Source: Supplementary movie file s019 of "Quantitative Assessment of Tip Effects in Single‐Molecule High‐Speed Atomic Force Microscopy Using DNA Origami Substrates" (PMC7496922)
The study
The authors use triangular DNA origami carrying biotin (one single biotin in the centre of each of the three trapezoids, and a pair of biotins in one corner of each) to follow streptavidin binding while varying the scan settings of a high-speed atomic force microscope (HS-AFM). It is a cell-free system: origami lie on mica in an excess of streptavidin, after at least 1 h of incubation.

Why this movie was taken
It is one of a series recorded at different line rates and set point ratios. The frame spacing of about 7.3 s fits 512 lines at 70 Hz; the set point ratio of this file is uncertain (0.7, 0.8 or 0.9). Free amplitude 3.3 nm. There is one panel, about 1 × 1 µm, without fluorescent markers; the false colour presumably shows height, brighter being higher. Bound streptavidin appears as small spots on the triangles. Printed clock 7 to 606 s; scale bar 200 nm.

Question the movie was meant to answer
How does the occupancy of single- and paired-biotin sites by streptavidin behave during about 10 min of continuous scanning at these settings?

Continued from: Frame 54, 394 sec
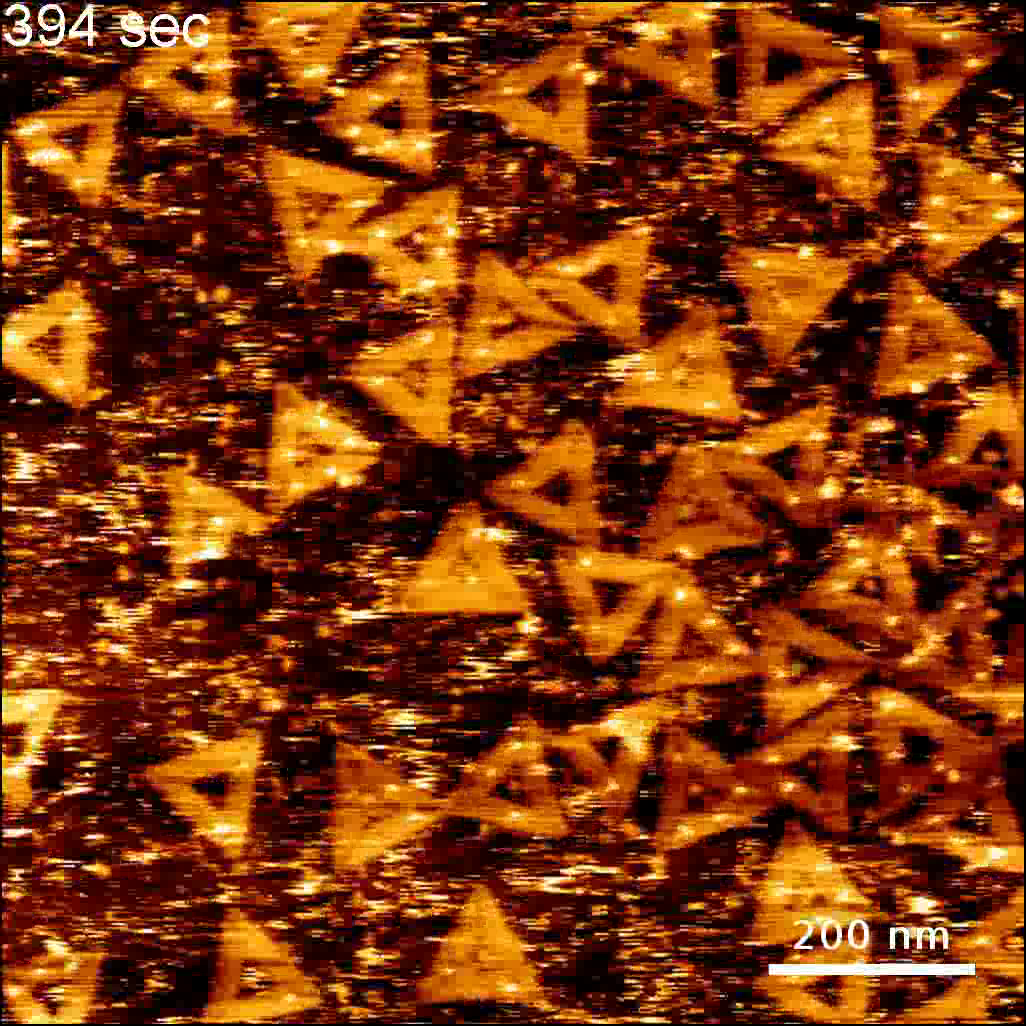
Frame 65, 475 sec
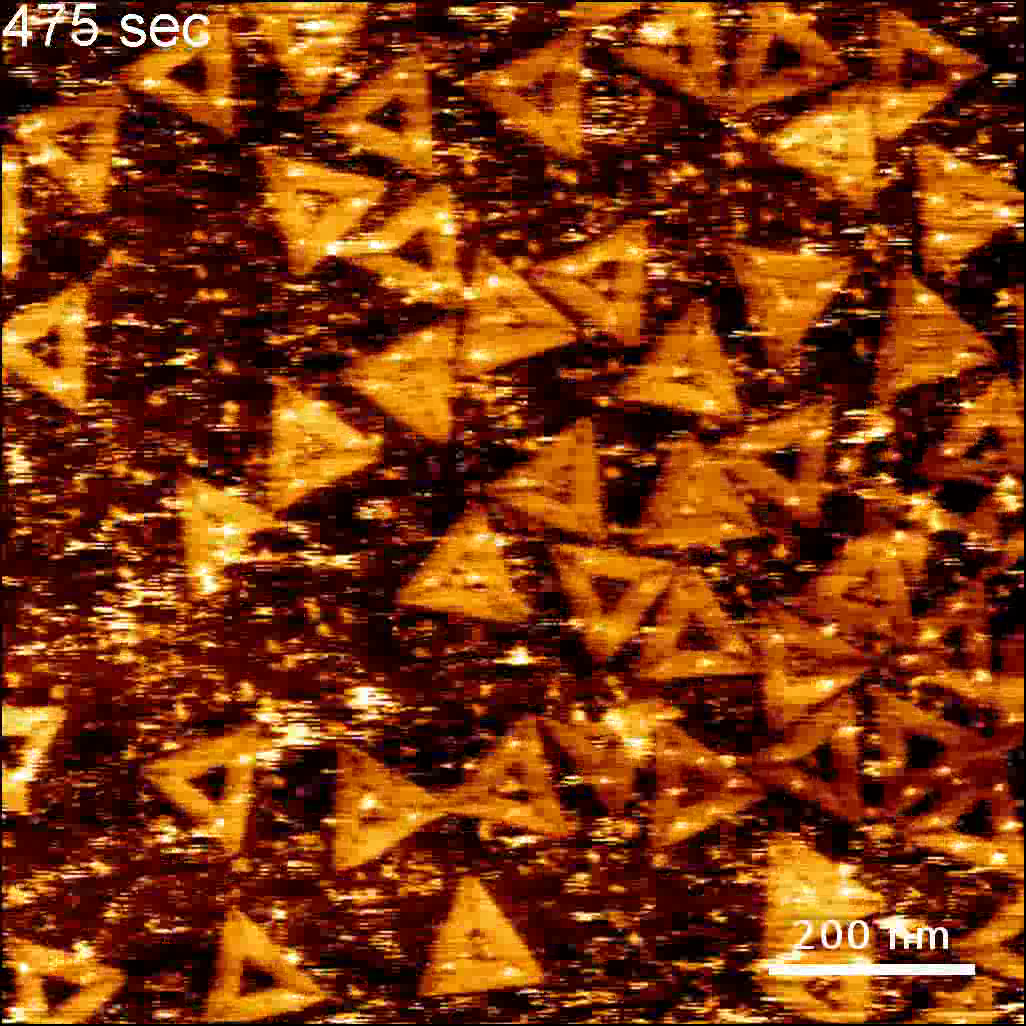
The unfolding origami has reached a plateau. From 394 to 475 s the relocated scaffold stays a near-complete triangle on its new site, shifting by only roughly 10 nm, while its lower corner remains tall in every pass. The residual material is therefore attached or still folded, unlike the mica clumps near the lower triangles, which appear and vanish between passes; it could be a last DNA flap or captured protein.

Intact scaffolds still slip separately. The triangle that once adjoined the folded origami tilts clockwise, the lower member of the touching pair to its right turns clockwise until its base is level, and the one in the bottom-left corner ends up pointing sideways. The first of these keeps the tall patch on its flank, so that material travels with the scaffold.

A new kind of spot settles in. The triangle right of the isolated lower-left one loses its long-lived upper-arm spot after about 410 s, and from 438 s a spot stands in its central opening, where no biotin was placed. This is probably streptavidin held on the mica inside the opening, not retained at a biotin site. Its right-corner spot and the lower-left triangle's corner spot persist.

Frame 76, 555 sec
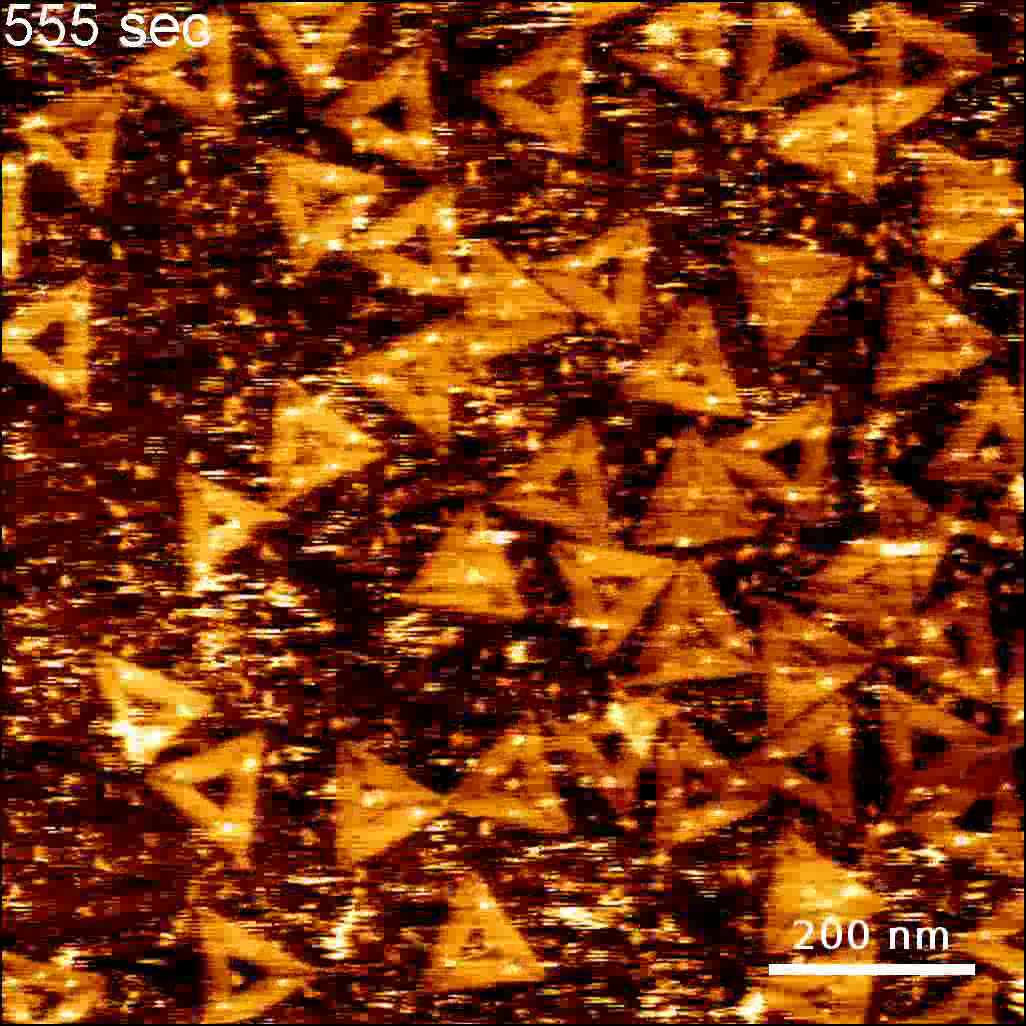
A second origami now breaks free and re-lands, so whole-scaffold transfer is not peculiar to the folded one. The protein-covered triangle at the left edge stays put through 526 s. During the 540 s pass its upper part is cut off, level with the lower end of a flat-topped strip on mica over 100 nm away. By 555 s the old site is empty and a complete triangle with an open centre lies there, turned point-right against the isolated lower-left triangle. The matching cut again favours a rapid, probably tip-driven hop, with further turning after landing. Its lower corner is still tall, so some protein or folded DNA probably travelled with it.

The bottom-edge triangle near the left also turns counterclockwise, while the unfolded origami stays anchored.

Paired-corner streptavidin remains on the lower-left triangle even as a scaffold detaches nearby, and the spot in its right neighbour's opening persists, though that is not a biotin site. A lone site can still refill: one arm of a triangle near the right edge, bare in most passes since about 110 s, carries a steady spot from 548 s.

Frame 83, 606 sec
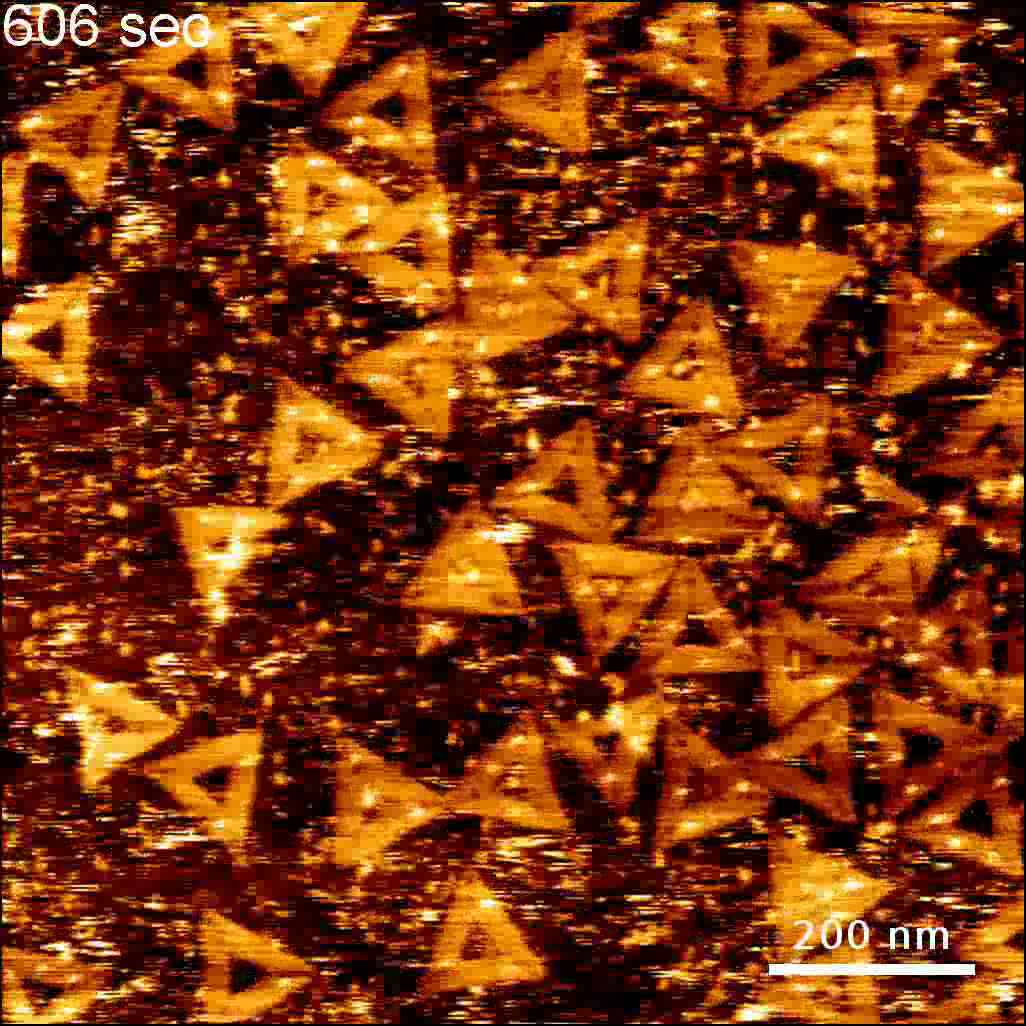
After ten minutes the two kinds of biotin site have parted. On 18 followed triangles, lone positions read about 20% occupied over the last two minutes, no more than background, against about 66% in the first 30 s, while paired corners keep about 65% against 75%. Paired spots remain as clear as before, so imaging alone cannot hide only the lone ones. Two-pocket attachment probably survives repeated tapping that strips singly held streptavidin.

The unfolded origami slips again, so its stable position at 475 s was only a pause. It starts to turn counterclockwise late in the interval, and by 606 s its upper edge is level and its body has shifted by roughly 20 nm. Its opening is clear, while tall material still runs along one arm to the lower corner. Because this material travels with the scaffold, it is probably tethered DNA or captured protein.

The re-landed origami stays at its new site but swings clockwise by 577 s and back by 599 s, pivoting on renewed mica contacts. Its tall corner clears by 570 s, and tall material reappears along one edge at 592 s, which favours loosely held protein over folded DNA. The spot in the opening of the triangle right of the lower-left one stays, off any biotin site.

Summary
Biotins on triangular DNA origami hold streptavidin, while the DNA's contacts with mica hold the scaffold. Both attachments give way under the scanning tip, but not equally. At the start spots sit at lone-biotin and paired-biotin places, above a mobile layer that is probably loosely adsorbed protein. Most lone sites empty within about 100 s; most paired corners keep their spots to 606 s.

Scaffolds slip separately from 36 s, often turning about 20° and then resting, as if several DNA–mica contacts fail and re-form together. A tall object, probably a folded or damaged origami, has a lasting flap from 80 s and a hooked form through 307 s. It hops about 150 nm between 314 and 321 s, flattens into a near-complete triangle by 394 s and turns again by 606 s. A protein-covered origami at the left edge makes a similar hop around 540 s. Paired-site streptavidin often outlasts the pose of its scaffold; singly held streptavidin often does not.

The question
Occupancy falls at lone sites and largely holds at pairs. On 18 triangles followed in their own frame (54 sites of each kind), lone positions read 66% occupied in the first 30 s, about half at 73 s, about 30% at 109 s and 20% over the last two minutes. Positions without biotin read 20–28% throughout, so late lone sites are near empty. Pairs go from 75% to 65%. Of sites filled early, 26 of 34 lone and 11 of 42 paired were empty at the end. Paired spots keep their contrast, so lost resolution is not the main cause. Some lone sites refill: the lower-left triangle's upper arm is filled at 7–14 s, empty at 21–73 s, filled at 80–182 s, then empty. Unaided release should be far too slow, with a lifetime of about 10 days reported for the complex; in other HS-AFM work singly bound streptavidin fell by about 40% while doubly bound fell by 10% or less (PMC11475364). Tip-driven loss is therefore probable. A companion movie at 8.5 s per frame shows similar thinning, whereas those at about 26 and 51 s per frame keep many triangles with five or six spots after 10 min. That points to line rate or number of passes, but their other settings may differ, and this file's set point is uncertain.

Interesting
1. Scaffolds jump, rest and sometimes return to an earlier pose (219–226 s). A few DNA–mica contacts may act as pivots. The motion is certain; tip driving is probable. Too little Mg²⁺ is known to leave adsorbed origami mobile (PMC8399889). Vary the force, the unscanned interval and the divalent ions.

2. The folded object becomes triangular after its hop (321–394 s). The tip may help a damaged origami unfold, and fresh mica contacts may hold it open. Confidence is moderate, since shedding protein would also lower it. Repeat without streptavidin and measure heights and volumes.

3. Many openings fill after about 200 s, and several gain a steady central spot where no biotin was placed (438 s onward in the triangle right of the lower-left one). Three followed triangles keep deep openings to the end, so a uniformly blunter tip is not enough. Mica texture also becomes more alike from pass to pass. Protein probably lodges in openings and sticks more firmly to mica; confidence is moderate. Image a previously unscanned area and run a streptavidin-free control.

